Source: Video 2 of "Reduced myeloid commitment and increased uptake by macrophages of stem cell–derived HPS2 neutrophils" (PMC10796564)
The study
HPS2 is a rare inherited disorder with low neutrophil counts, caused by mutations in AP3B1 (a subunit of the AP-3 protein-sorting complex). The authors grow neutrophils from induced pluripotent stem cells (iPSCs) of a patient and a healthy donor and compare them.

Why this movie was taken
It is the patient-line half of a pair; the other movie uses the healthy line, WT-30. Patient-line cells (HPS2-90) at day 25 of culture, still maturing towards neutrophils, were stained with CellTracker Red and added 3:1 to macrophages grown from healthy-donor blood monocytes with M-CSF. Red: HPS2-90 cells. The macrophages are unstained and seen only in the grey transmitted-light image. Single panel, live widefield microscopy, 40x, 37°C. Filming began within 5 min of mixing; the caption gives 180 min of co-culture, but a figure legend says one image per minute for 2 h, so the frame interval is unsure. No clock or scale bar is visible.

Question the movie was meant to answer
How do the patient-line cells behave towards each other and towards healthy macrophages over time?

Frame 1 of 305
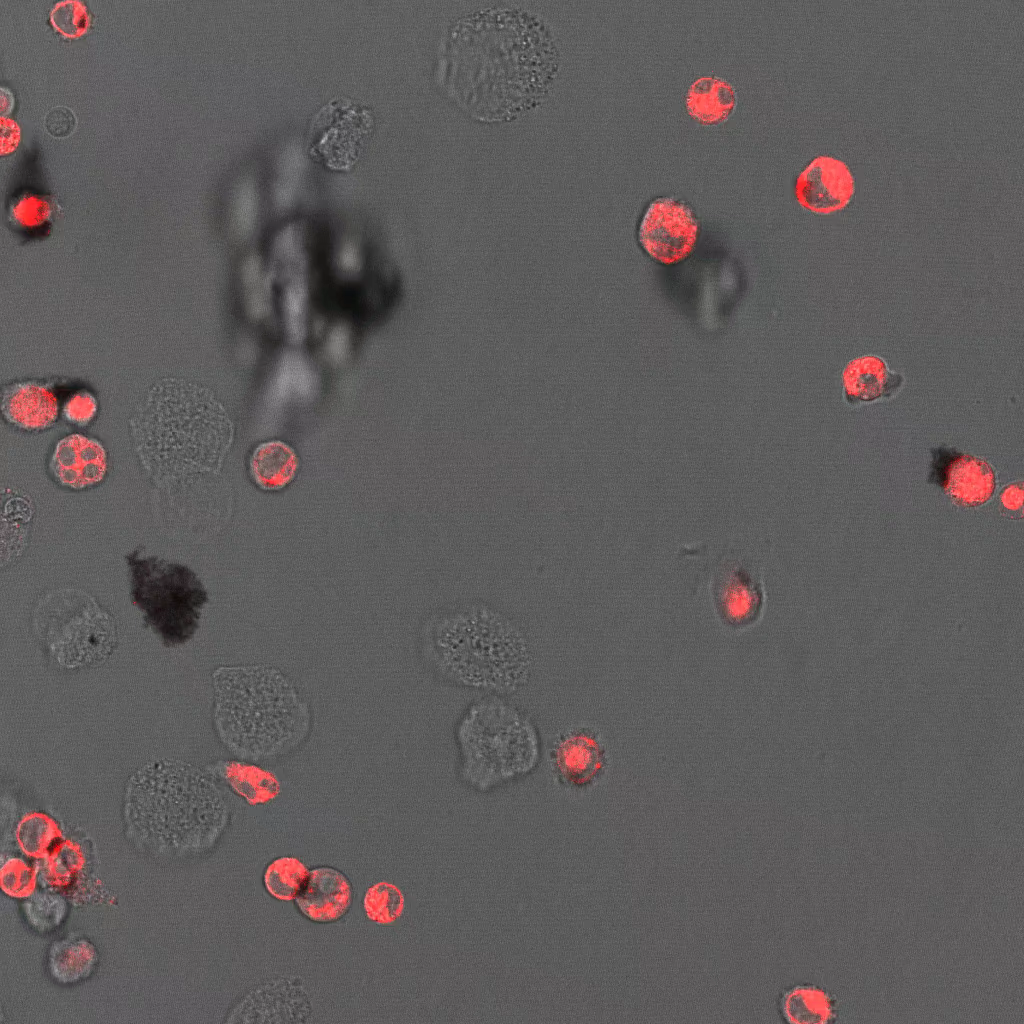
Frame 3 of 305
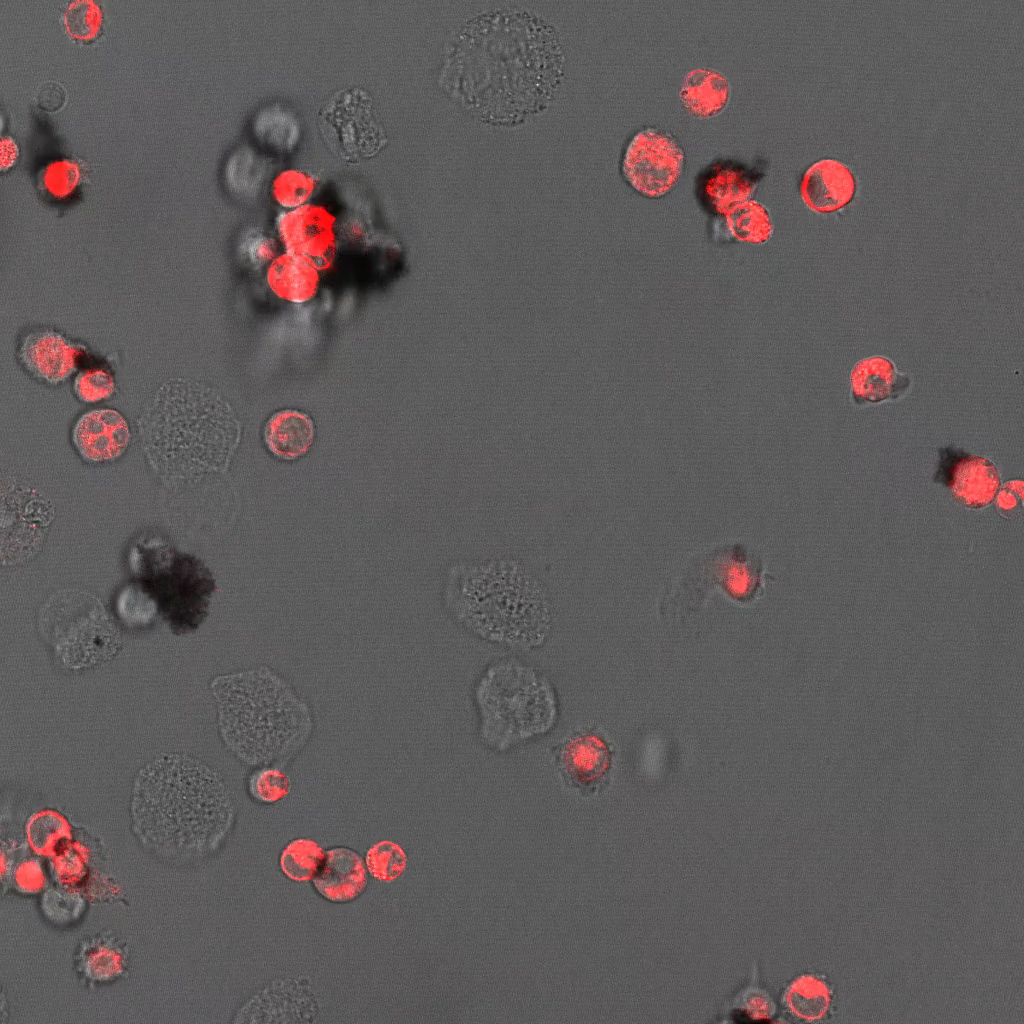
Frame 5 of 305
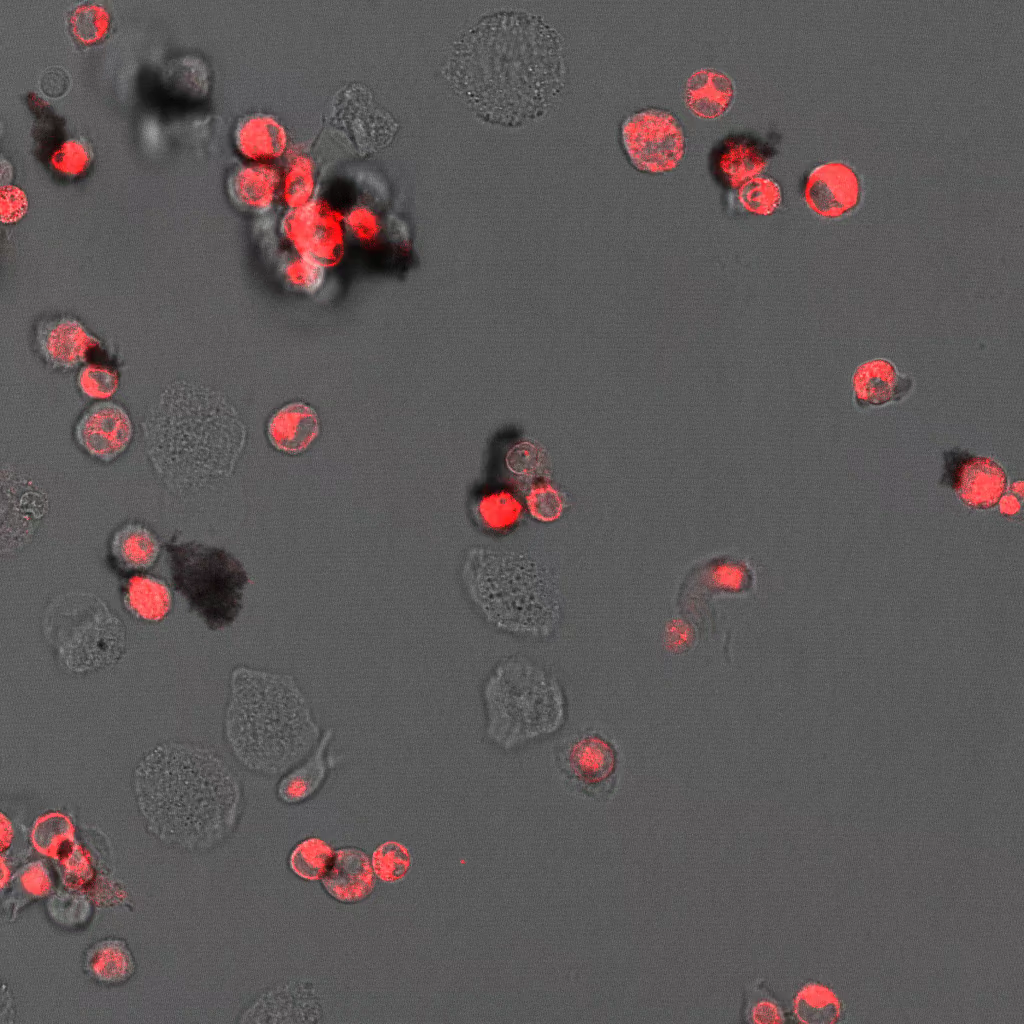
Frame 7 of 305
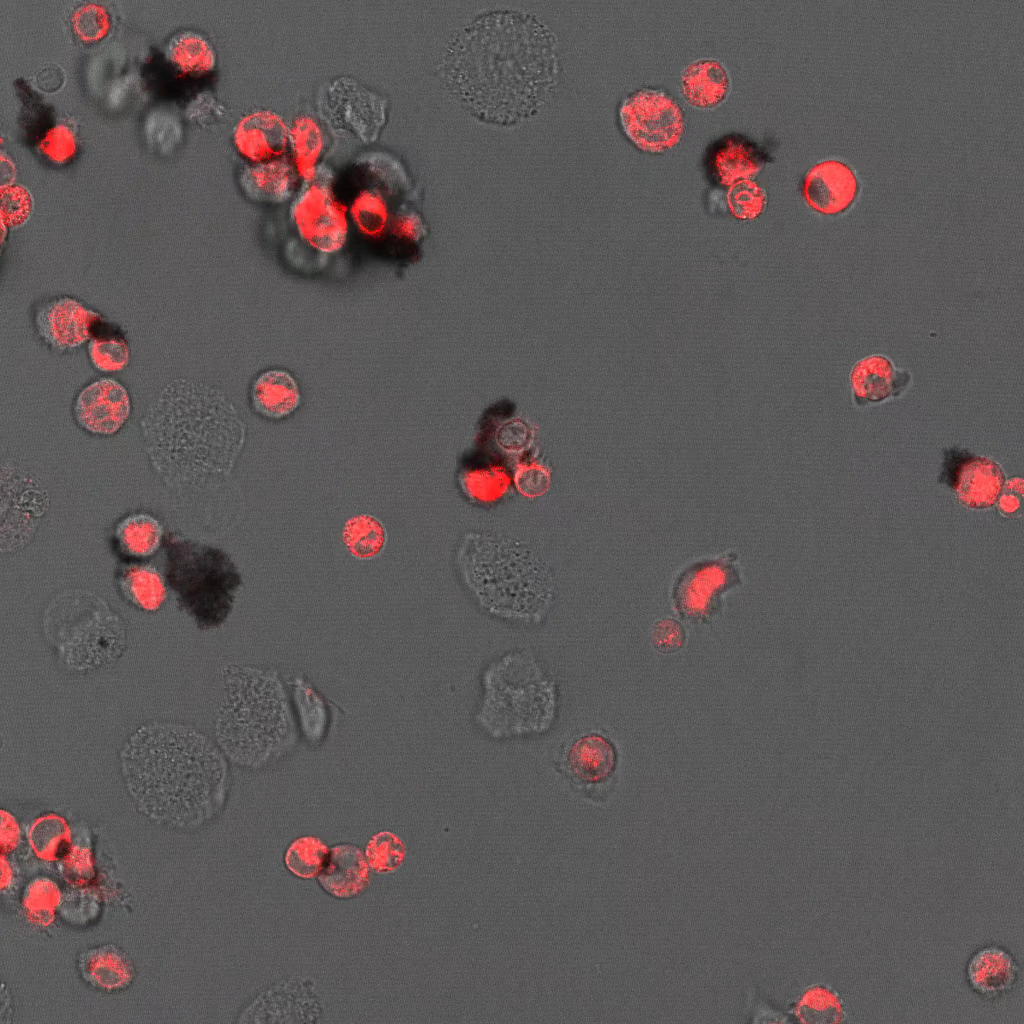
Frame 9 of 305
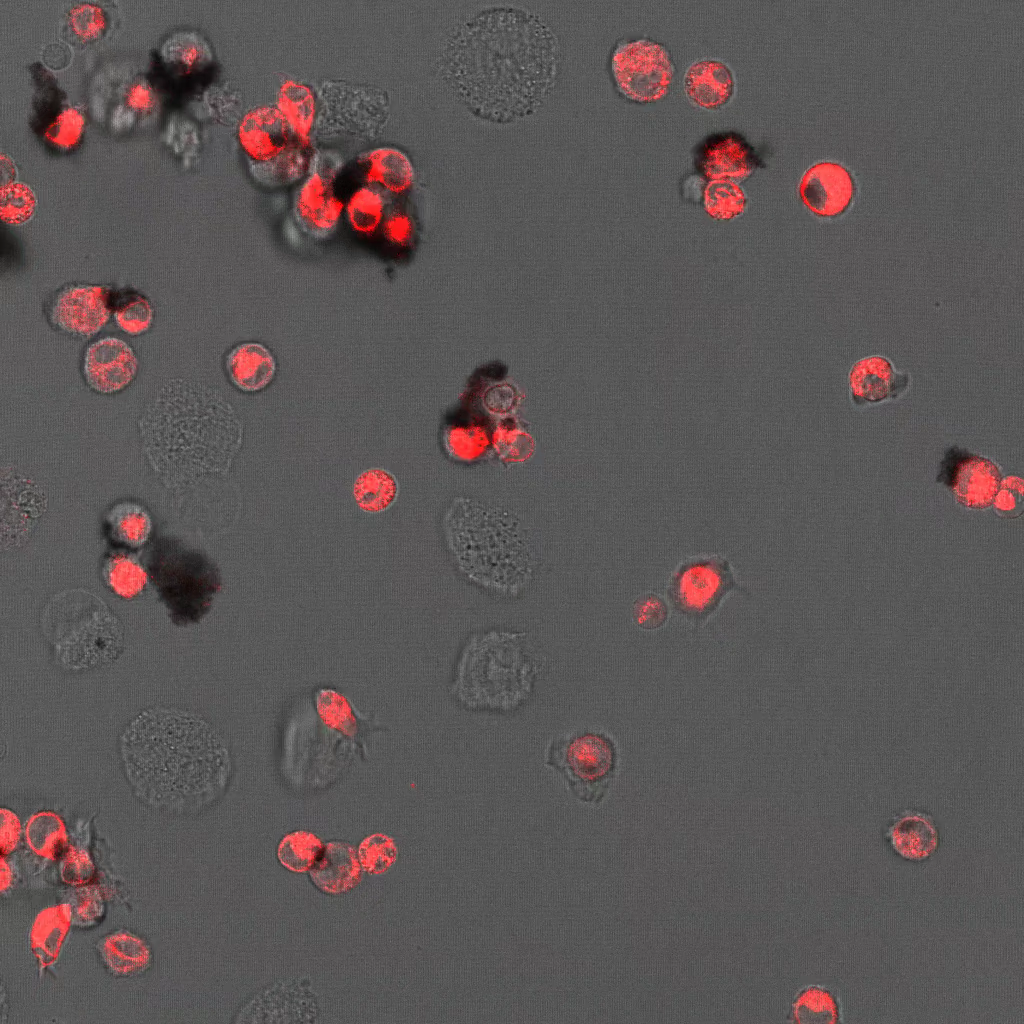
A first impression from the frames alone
Patient-cell clumps are built around black material, so clumping may be debris-mediated. Seen: most persistent groups contain or touch opaque black material: the large clump, the left-edge clump, the upper-right group, the left-central pair, the lower-central cluster and the cluster that settles right of centre. Smaller groups also show dark spots at their junctions. Many groups land with the material already attached. Inference: the glue may be dead-cell residue, released DNA, protein aggregate or carried-over culture matrix rather than altered adhesion between living HPS2 cells. This bears directly on reading clumping as a patient-cell behaviour.

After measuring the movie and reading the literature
Patient-cell clumps sit around dark debris
In this one movie 73 of 79 counted views of patient-cell groups of three or more touch lumps of black material, and at least three groups drop into view with it already attached, so the clumping cannot be read simply as stickier patient cells; whether the material causes it is untested.

The tests that would settle this, filtration, DNase, staining the material or adding it to healthy-line cells, cannot be run on these movies. What can be shown is association and co-arrival.

Ragged, nearly opaque flocs sit inside or beside most large patient-cell groups. They are material rather than only shadow: similar flocs lie apparently alone or cap single cells. In 16 frames, 73 of 79 views of groups of three or more touched dark material, against 95 of 336 single cells; randomly shifted masks gave far less contact. These are repeated views of perhaps ten clumps in one field. Small dark junction spots may still be shadow.

At least three clumps arrive ready-made: one descends over frames 1-4, another appears at frame 5, and a rosette of about five cells round a black core lands at frame 55 and is still there at frame 305. Assembly before filming is therefore seen, but it is not everything: cells in groups of three or more go from 9 of 29 at frame 3 to 29 of 63 at the end.

The healthy-line movie holds similar material at about one eighth the area, bridging some pairs. Debris load therefore differs between the two movies compared. Away from dark material, pairing is equal (18 against 19%), and groups of three or more are rare in both (4.5 against 1.9%).

Four results cut the other way. Counting only large dark cores, bare patient cells in groups of three or more are 16.6% against 3.5%. Dark-touching healthy cells seldom reach groups of three, 12% against 58%, though their flocs cover less area. Among patient pairs that could be followed, separation was the same with and without dark contact, 149 of 674 against 14 of 55. And two inspected patient flocs lie without cells for long stretches. Stickier or debris-shedding patient cells remain a serious rival.

The paper shows clusters in patient cultures before mixing (Fig 3A) and black material in both lines in Fig 3C, unmarked. Its Methods give scraped Matrigel cultures, unequal seeding and a wash, with no filtering stated. The nearest opened precedent is dark nanoparticles caught in neutrophil DNA traps (PMC6176021); what is left as new is a caveat on this movie. I put debris attachment as the main source of excess grouping at about 50%. Cause and composition are untested, and the confocal uptake result is not affected.

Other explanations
1. HPS2 cells are more cohesive, or shed/trap more debris, and the material is secondary (about 35%). For: points (a), (b), the strict-core result and Fig 3A. Against: inclusive bare pairing is equal to WT (18 vs 19%); bare HPS2 contacts were not kept longer than WT (41/325 vs 44/259). The paper's normal viability argues against abundant cell death, and so also against the dead-cell-residue version of the best explanation.
2. Optical shadow of thick stacks as main cause (about 10%). Against: lone flocs and caps on single cells are equally black. For: small junction spots may be shadow, and the shifted mask does not control for this.
3. Density or crowding as main cause (about 5%). For: 54 vs 33 cells/frame, rising with time. Against: dark and bare cells differ within one field.
4. HPS2 macrophages gathering cells and debris: compatible with the paper's cytospins, unresolved here, and may overlap 1.
5. Magnetic-bead/iron aggregates with DNA traps: unlikely, untested; flocs settle with the added cells, while bead-selected macrophages had been cultured for 10 days.

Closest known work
PMC10796564 (source, opened): same clumps and pre-existing culture clusters; not the black cores. New here is only the count of dark contact, the arrival of clumps with it attached and the load difference from WT. PMC6176021 (opened, passages): nearest mechanism; brightfield shows dark iron nanoparticles entrapped in neutrophil DNA traps as co-aggregates. Differs: added particles, blood neutrophils, DNA stained; neither iron nor DNA is shown here. PMC9966259 (abstract only): bacterial aggregates on DNA from lysed cells, dispersed by DNase. PMC4888249 (abstract only): poor tissue dissociation leaves debris. Clumping by dead-cell DNA is standard bench knowledge; my searches did not find it reported for HPS2 cells.

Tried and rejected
Larger groups touching dark material by size alone: rejected by shifted mask, which does not control for shadow. Global dimming: relative threshold. Shadow: rejected for lone flocs only. Withdrawn on re-check: that contacts with dark material last longer in both genotypes (lost tracks drive it; followed HPS2 pairs show 22 vs 25% separation). Narrowed: that bare patient cells group like WT (holds for pairs under the inclusive threshold, not for groups >=3 with strict cores). Two runs gave no output and were replaced by lighter ones.

